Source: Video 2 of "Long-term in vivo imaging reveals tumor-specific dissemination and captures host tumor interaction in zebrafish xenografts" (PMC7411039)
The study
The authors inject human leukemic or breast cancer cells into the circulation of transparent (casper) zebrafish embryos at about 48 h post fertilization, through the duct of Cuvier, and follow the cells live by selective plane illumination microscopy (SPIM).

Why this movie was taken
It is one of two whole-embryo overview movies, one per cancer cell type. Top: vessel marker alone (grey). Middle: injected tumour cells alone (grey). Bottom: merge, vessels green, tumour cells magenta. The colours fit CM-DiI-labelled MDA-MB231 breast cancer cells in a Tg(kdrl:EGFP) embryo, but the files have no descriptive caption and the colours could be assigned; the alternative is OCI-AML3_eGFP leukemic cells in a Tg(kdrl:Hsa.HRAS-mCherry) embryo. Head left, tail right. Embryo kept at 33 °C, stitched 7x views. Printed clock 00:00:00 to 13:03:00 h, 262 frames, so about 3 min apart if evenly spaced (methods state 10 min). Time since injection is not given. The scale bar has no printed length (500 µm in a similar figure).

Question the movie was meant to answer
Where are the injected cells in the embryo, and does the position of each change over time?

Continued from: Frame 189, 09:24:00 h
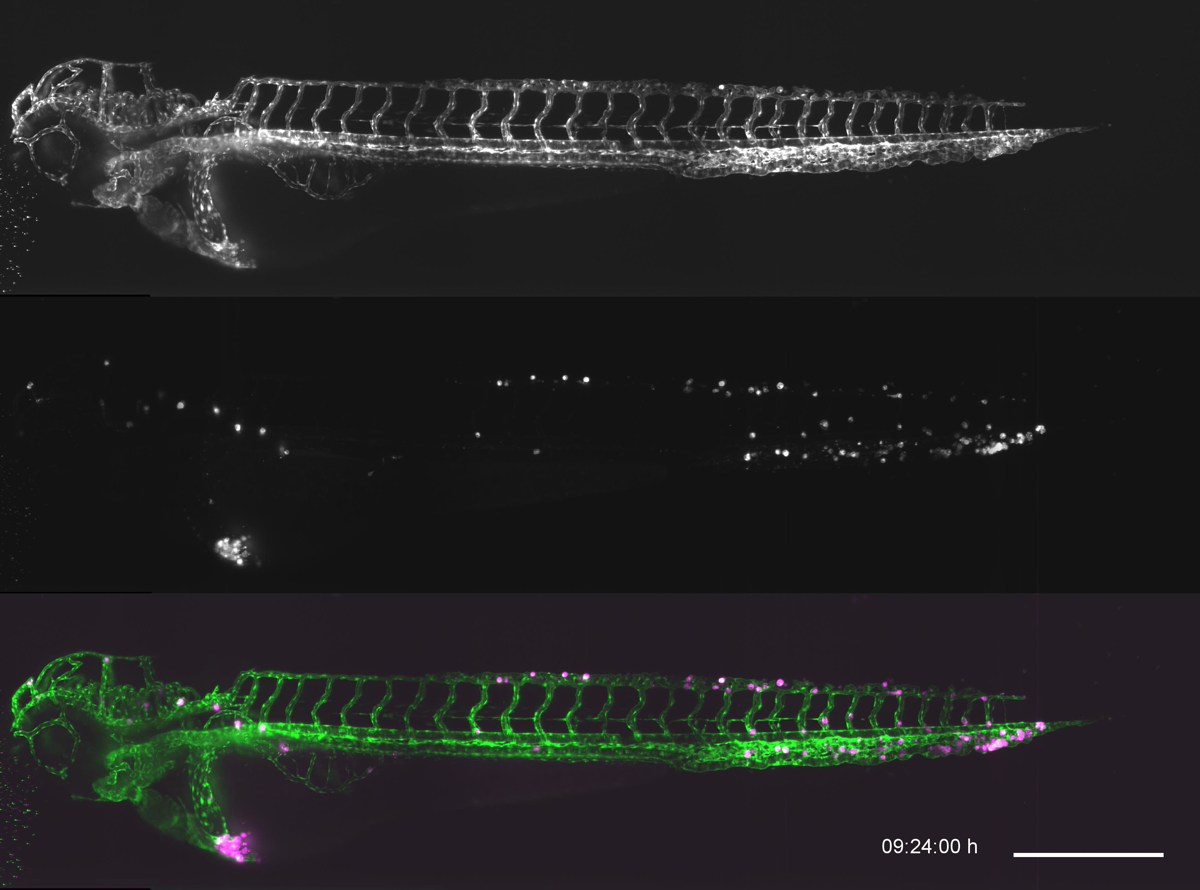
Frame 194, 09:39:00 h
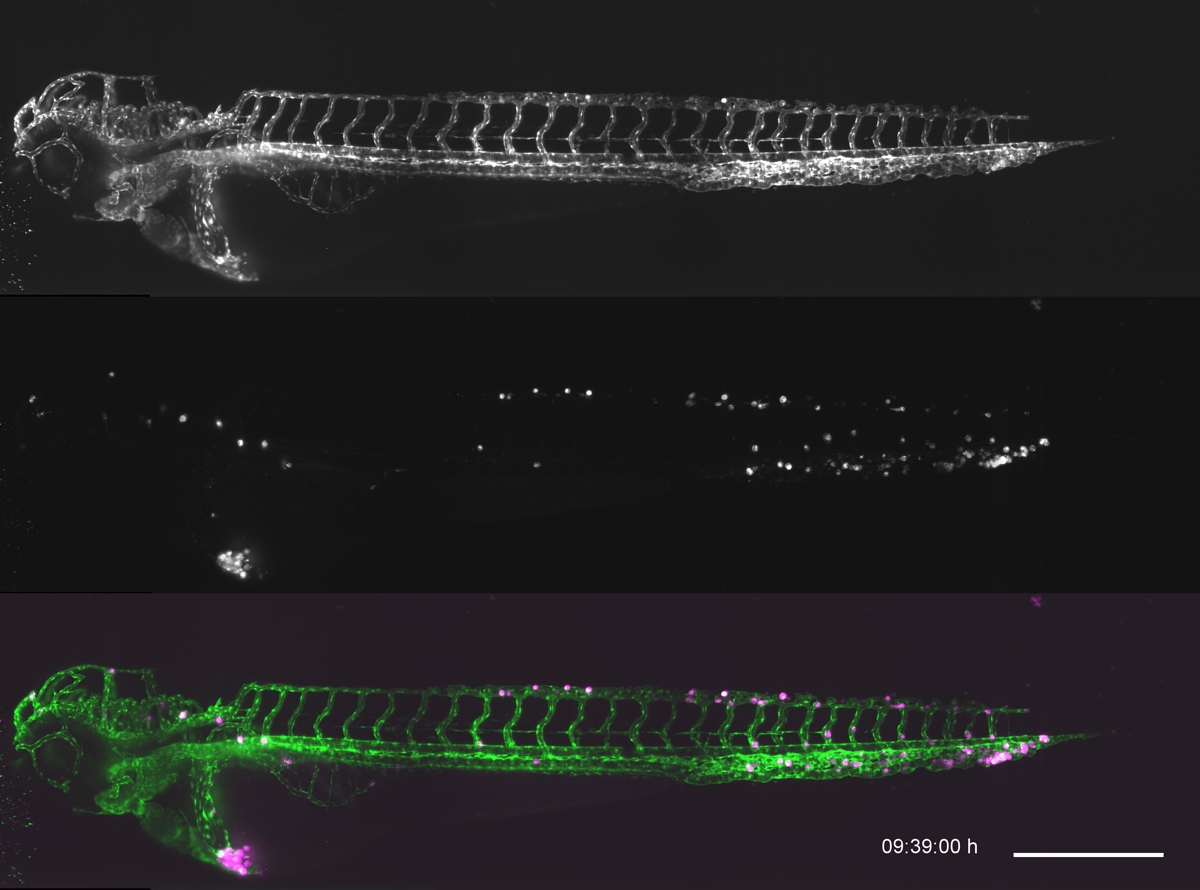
The quiet phase extends for another 15 minutes, but two cells are still creeping through it. No tumour cell clearly enters, leaves or changes vessel, so any redistribution by blood is either below this overview's resolution or falls between its three-minute samples. The embryo again drifts as a whole, and the dorsal-vessel, plexus, tail-tip and duct cells keep their places relative to the endothelium.

The cell at the base of an anterior segmental has now stayed for about 27 minutes, which strengthens the case for real retention by adhesion or a tight fit. Other cells have come loose after longer waits, so it may not be permanent. Measured against the vessels, its bright neighbour descends about 7 µm and the mid-trunk cell beside the axial vessels moves about 9 µm headward, roughly 0.5 µm/min each if the bar is 500 µm, while neighbouring cells stay fixed. Both directions fit slow venous drainage of cells that still hold the wall, though crawling could give such speeds.

The lack of larger movements could mean that few loose cells remain in circulation, that flow is weaker, or simply that the interval is short; without visible blood flow, these cannot be separated.

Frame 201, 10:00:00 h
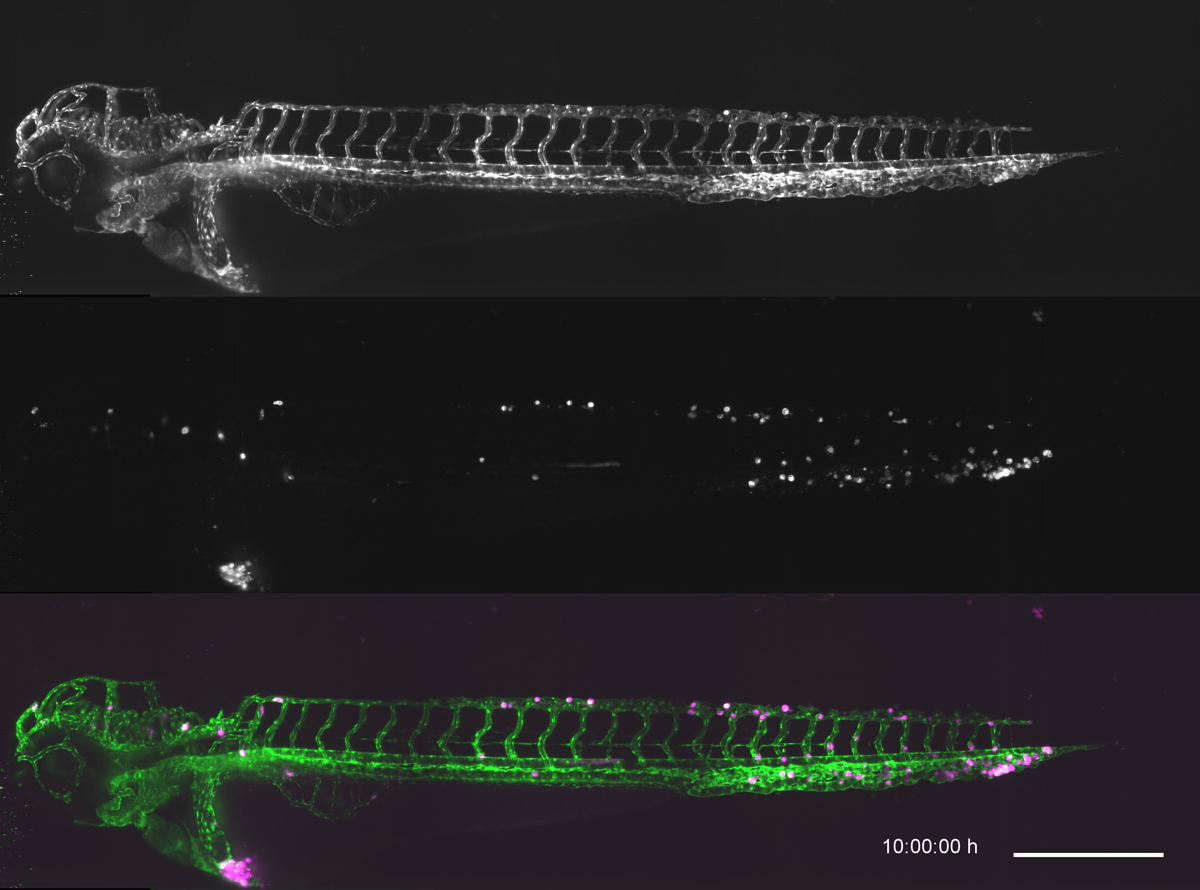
The quiet phase ends, as blood flow is again moving tumour cells through narrow vessels. The cell lodged at the base of an anterior segmental since 09:12 lengthens into the lumen by 09:54, is partway up at 09:57 with a faint trailing part, and lies elongated in the dorsal vessel at 10:00. After some 45 minutes' delay it was therefore pushed up within about six minutes, as expected from arterial pressure, and this vessel carried another cell upward hours earlier. A fainter body lies near the top of the foremost segmental at 10:00, perhaps the trailing part taking the venous way down. The bright neighbour low in that segmental barely moves.

In the head, a cell at the top of a vertical hindbrain vessel moves down it after 09:48, consistent with local drainage.

Faint streaks appear along the caudal axial vessels at 09:48 and in mid-trunk at 10:00, both at the level of the aorta. They are probably cells passing in arterial blood, so some still circulate at ten hours. The duct group, tail-tip mass and most plexus and dorsal-vessel cells hold.

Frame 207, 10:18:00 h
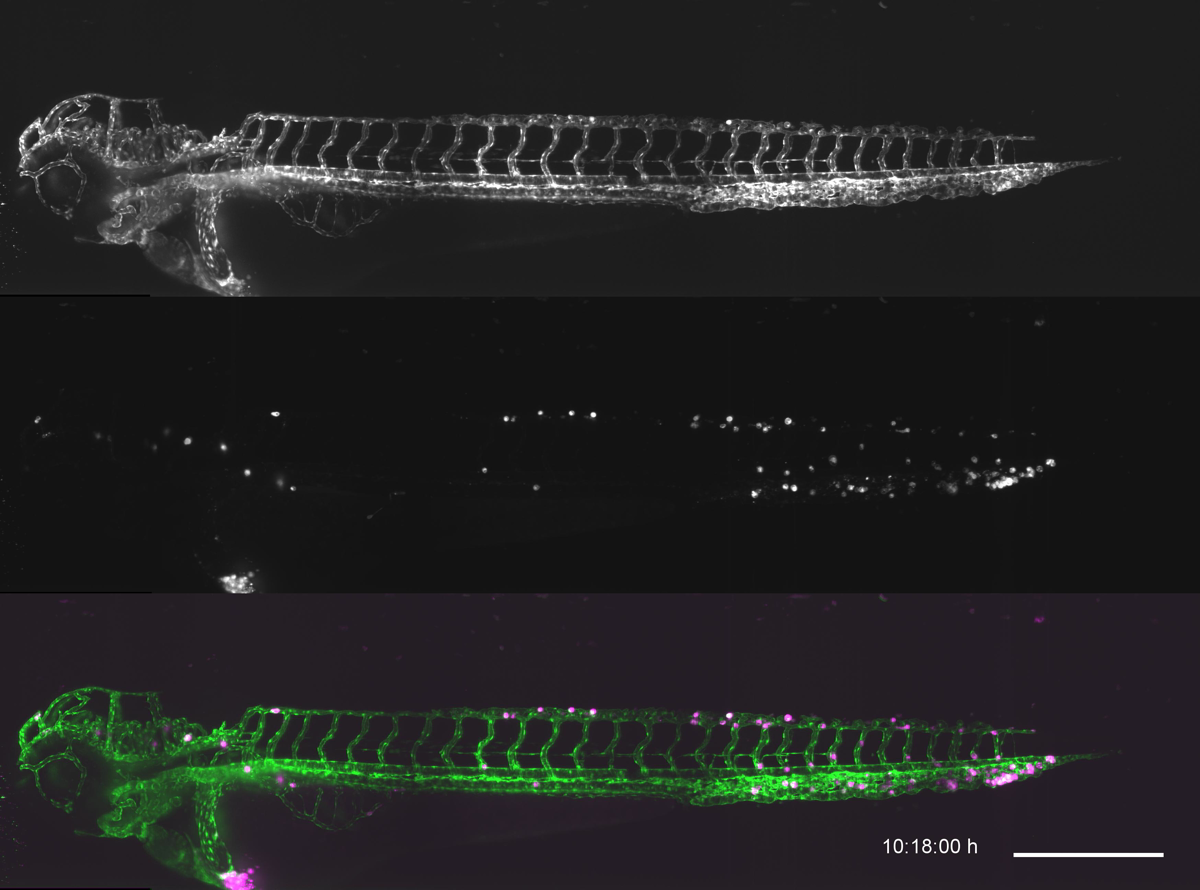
Narrow vessels and venous drainage continue to move a few tumour cells at the front of the embryo, while the trunk and tail cells hold. The bright cell low in the foremost segmental, which had almost stopped, drops about 16 µm between 10:06 and 10:12, if the bar is 500 µm, and reaches the axial vessels. A slow approach followed by a sudden step fits drainage freeing a cell held at the vessel's mouth. The cell at the front of the dorsal vessel slips slightly headward, and the faint body near the foremost segmental's upper end is gone by 10:03, so it was only passing.

In the head, the hindbrain cell continues down toward the base of its vertical vessel and looks fainter, perhaps because it lies deeper. A diffuse body that had lain against the long-held cell below the anterior axial vessels separates from it by 10:09 and sits farther headward. Most simply it came loose; a new arrival coinciding with its loss is possible. The long-held cell itself stays.

The mid-trunk streak is absent by 10:03, consistent with a cell in transit. Mid-trunk, rear dorsal-vessel, plexus and tail-tip cells keep their places, while drift again hides part of the duct group.

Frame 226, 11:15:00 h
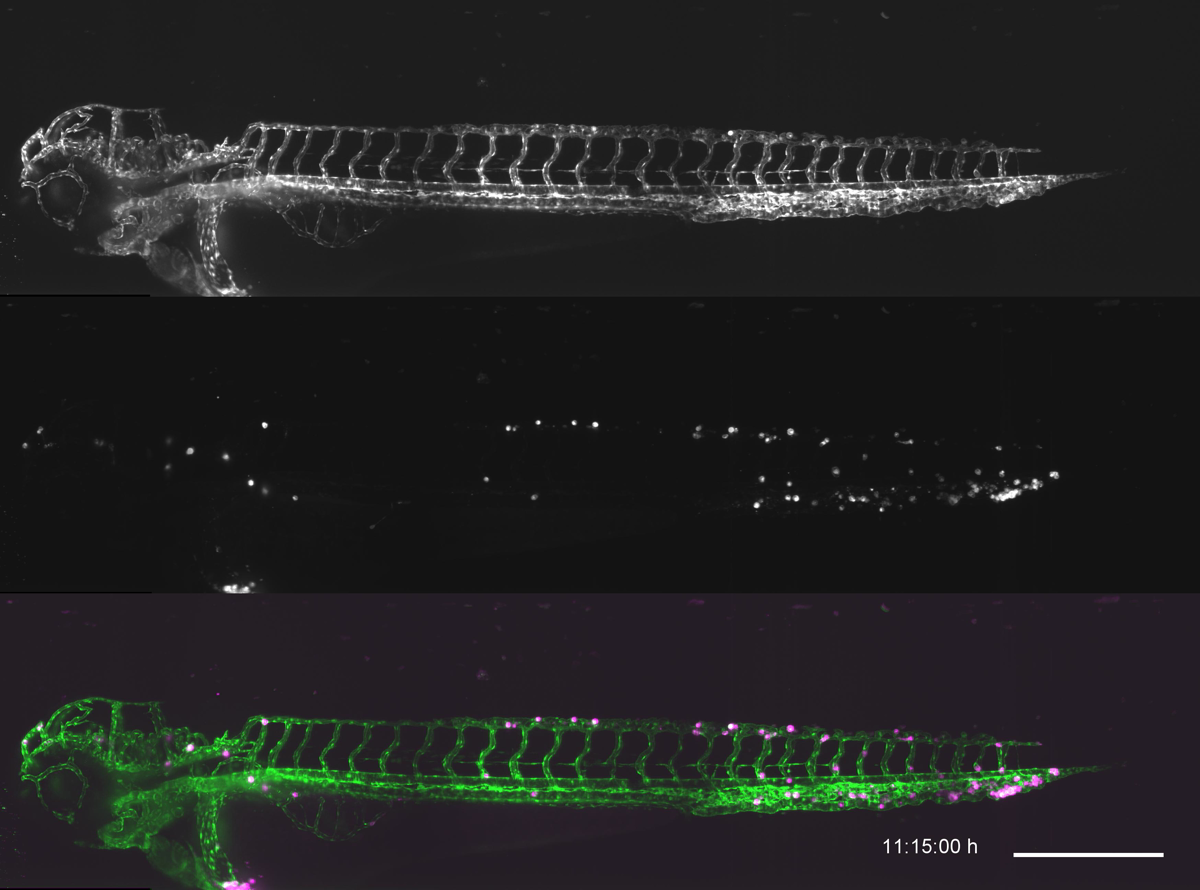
Blood is still pushing tumour cells through narrow segmentals, now in the tail, where one cell appears to climb to the dorsal vessel. It sits near the lower end of a segmental above the caudal plexus until about 10:48, is elongated partway up at 10:57, and joins a cell already at the dorsal end by 11:15. The long wait and quick ascent fit arterial pressure freeing a cell moulded to its lumen, though crawling cannot be excluded. This shows that some cells near the plexus were not settled.

At the front of the dorsal vessel, the cell creeps headward and rounds up by about 10:36, then holds near the front segmental. The bright cell that reached the axial vessels pauses there, while the diffuse body approaches it headward, consistent with cardinal venous drainage. Another cell appears at the front of the head, so blood probably still seeds new sites. Mid-trunk cells, most plexus cells and the tail-tip mass hold; drift hides most of the duct group.

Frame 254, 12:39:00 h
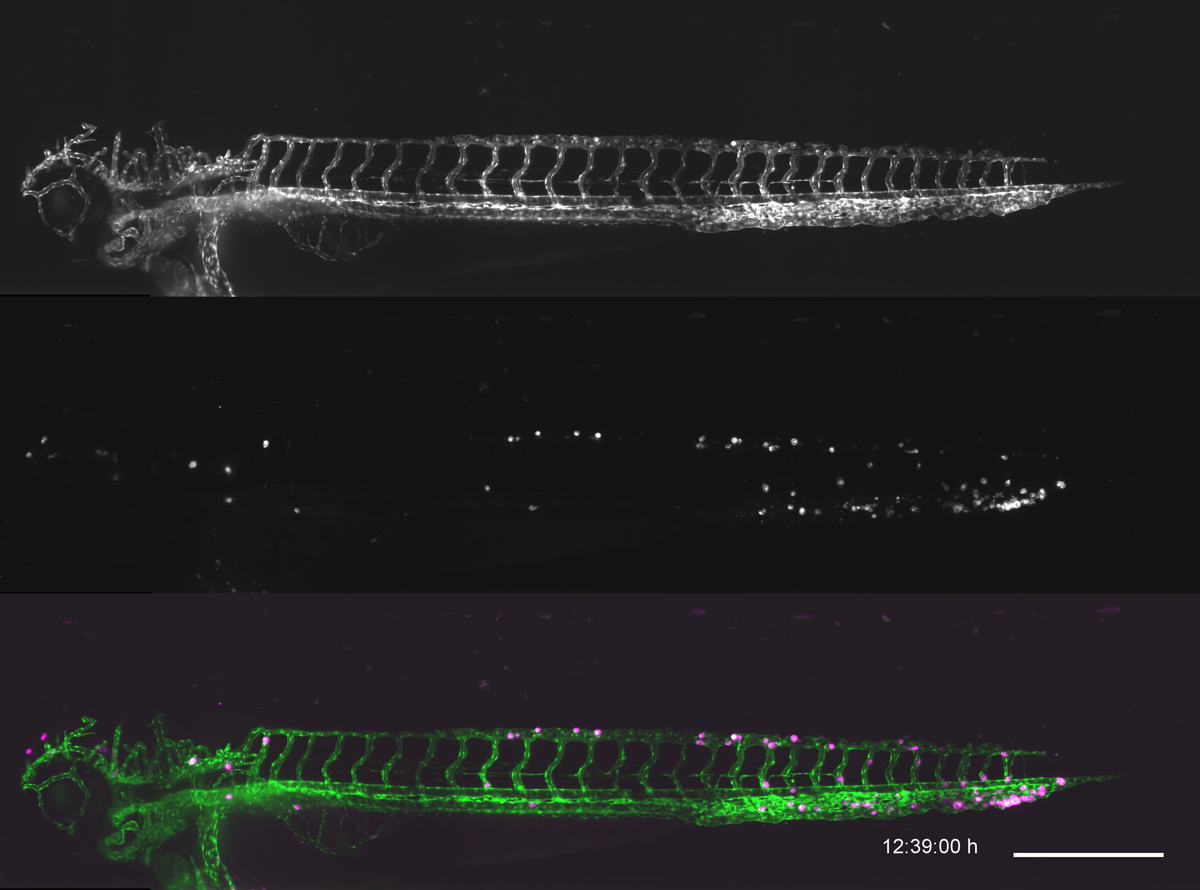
Cardinal venous drainage is carrying a long-delayed tumour cell toward the duct of Cuvier. The bright cell at the anterior axial vessels barely moves until about 12:12, then creeps headward in growing steps and nears the top of the duct by 12:39. Its delay and gradual release fit flow loosening an adherent cell, though crawling could contribute. The diffuse body behind it is gone by 11:30, probably swept onward, although no exit is seen. In mid-trunk, a small body emerges just ahead of a lodged cell in the axial vessels at 11:36 and moves headward at roughly 7 µm/min, if the bar is 500 µm, until 11:54. It may be a shed fragment or a small passing cell.

The cell at the front of the dorsal vessel slips slightly down into the foremost segmental, the route an earlier cell took. Beneath the hindbrain, a faint cell approaches a long-held one, touches it by 12:18 and is no longer seen by 12:30; another starts moving headward by 12:33.

At 12:39 the dorsal head vessels abruptly vanish while deeper hindbrain vessels remain. Changed imaging depth is likelier than vessel regression, so head cells now lying beyond visible endothelium do not show extravasation.

Mid-trunk, rear dorsal-vessel and most plexus and tail-tip cells hold. The duct group has drifted out of view.

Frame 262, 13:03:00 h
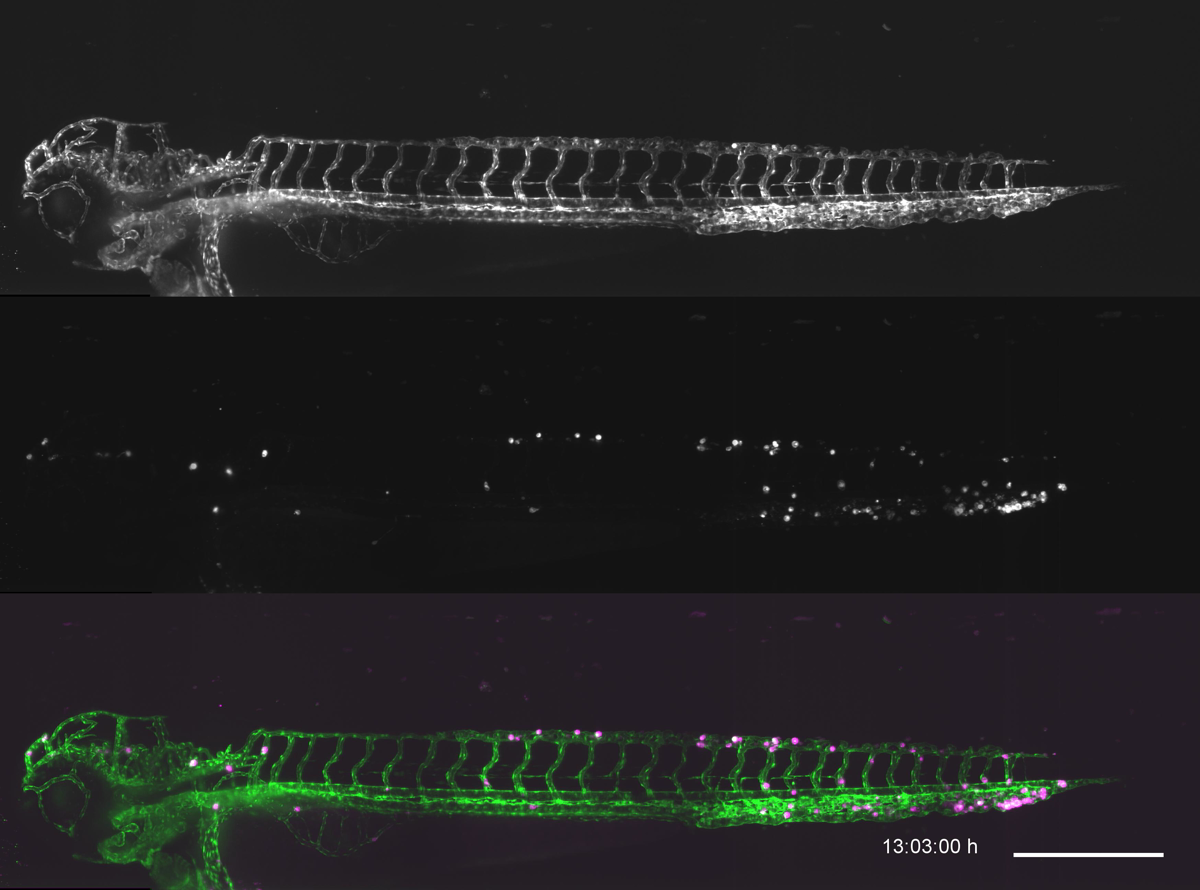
Venous drainage has now carried the long-delayed tumour cell into the top of the duct of Cuvier. It moves down and headward in small successive steps, roughly 2 µm/min if the bar is 500 µm. Such slow travel in a main vein suggests flow dragging a cell that still holds the endothelium, or crawling, rather than free transport. The cell at the front of the dorsal vessel also sinks farther down the front segmental, supporting drainage there.

In the front of the caudal plexus, one cell shifts slightly headward toward its neighbour by about 12:48, so even this pool loosens locally. A tumour cell also seems to join the rear dorsal-vessel group by 13:00, and a small spot appears near the anterior trunk vessels at 13:03; one frame cannot show whether it stays.

The dorsal head vessels are back by 12:42, confirming that imaging depth, not regression, hid them. Most mid-trunk, plexus and tail-tip cells hold, so after 13 hours a largely retained population coexists with a few slowly moving cells. Extravasation remains unresolved.

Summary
The heart drives blood out through the aorta and back through veins, and narrow segmentals slow the large tumour cells on the way. At 00:00 the cells already occupied the duct of Cuvier, segmentals, dorsal vessel, head and a dense tail-tip mass. By 01:39 most mid-trunk rods had cleared, some by climbing to the dorsal vessel, and the caudal plexus was filling, probably partly from the loosening tail-tip mass. Free circulation then faded: cells seen for a single frame occur in nearly nine in ten frames up to 01:39, but in about one in seven after 05:30. What remained was slow. Cells climbed some segmentals and descended others; at the front, two bright cells each climbed one vessel, crossed headward along the dorsal vessel and began sinking into its neighbour. Others crept headward in the plexus and cardinal vein. After a quiet phase to about 09:54, an anterior cell climbed at 09:57, a tail cell climbed by 11:15, and another cell entered the duct by 13:03. Flow, deformation and adhesion together fit this repeated delay and release. Active crawling could contribute.

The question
The movie answers this partly. Tumour cells lie in the duct, tail tip, caudal plexus, dorsal vessel, segmentals, axial vessels and head. Comparing 00:00 with 04:48 shows the main redistribution: trunk segmentals clear and the plexus fills. Between 09:06 and 13:03, the mid-trunk dorsal-vessel group and most rear dorsal-vessel and tail cells keep their places, while an anterior cell moves into the duct. The duct group is present at 00:00, 04:48 and 09:39 but cannot be judged at the end. Not every cell can be tracked: fast transit falls between frames, cells look alike, left and right vessels overlap, and head depth varies. Extravasation and tumour identity remain unresolved.

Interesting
1. Some cells creep headward along axial vessels at roughly 0.5 to 2 µm/min, if the bar is 500 µm, and a small body moves at about 20 µm/min. Flow could be dragging adherent cells, or they could crawl. The slow movement is clear, its cause uncertain. Briefly stopping the heart, or blocking integrins, while imaging wall contacts and blood flow would separate these.

2. A mid-trunk dorsal-vessel group persists from 09:06 to 13:03, while segmentals release cells. Low shear or local adhesion could make parts of this vessel a retention site. Persistence is clear, the mechanism a guess. Inert 15 µm beads lodge at the tail turn like tumour cells (PMC3978640); flow mapping and whether beads also stay in the dorsal vessel would test it.

3. The duct narrows by about a third by 01:39 and then keeps its width, yet its tumour group goes on contracting through 04:48 and is tighter still at 09:21. Continued narrowing therefore cannot explain the later packing; tumour cell-cell adhesion, or reshaping of the duct's yolk-side end, could. I am confident of the timing, not of the cause. Injected adhesion-deficient cells or beads would test it.

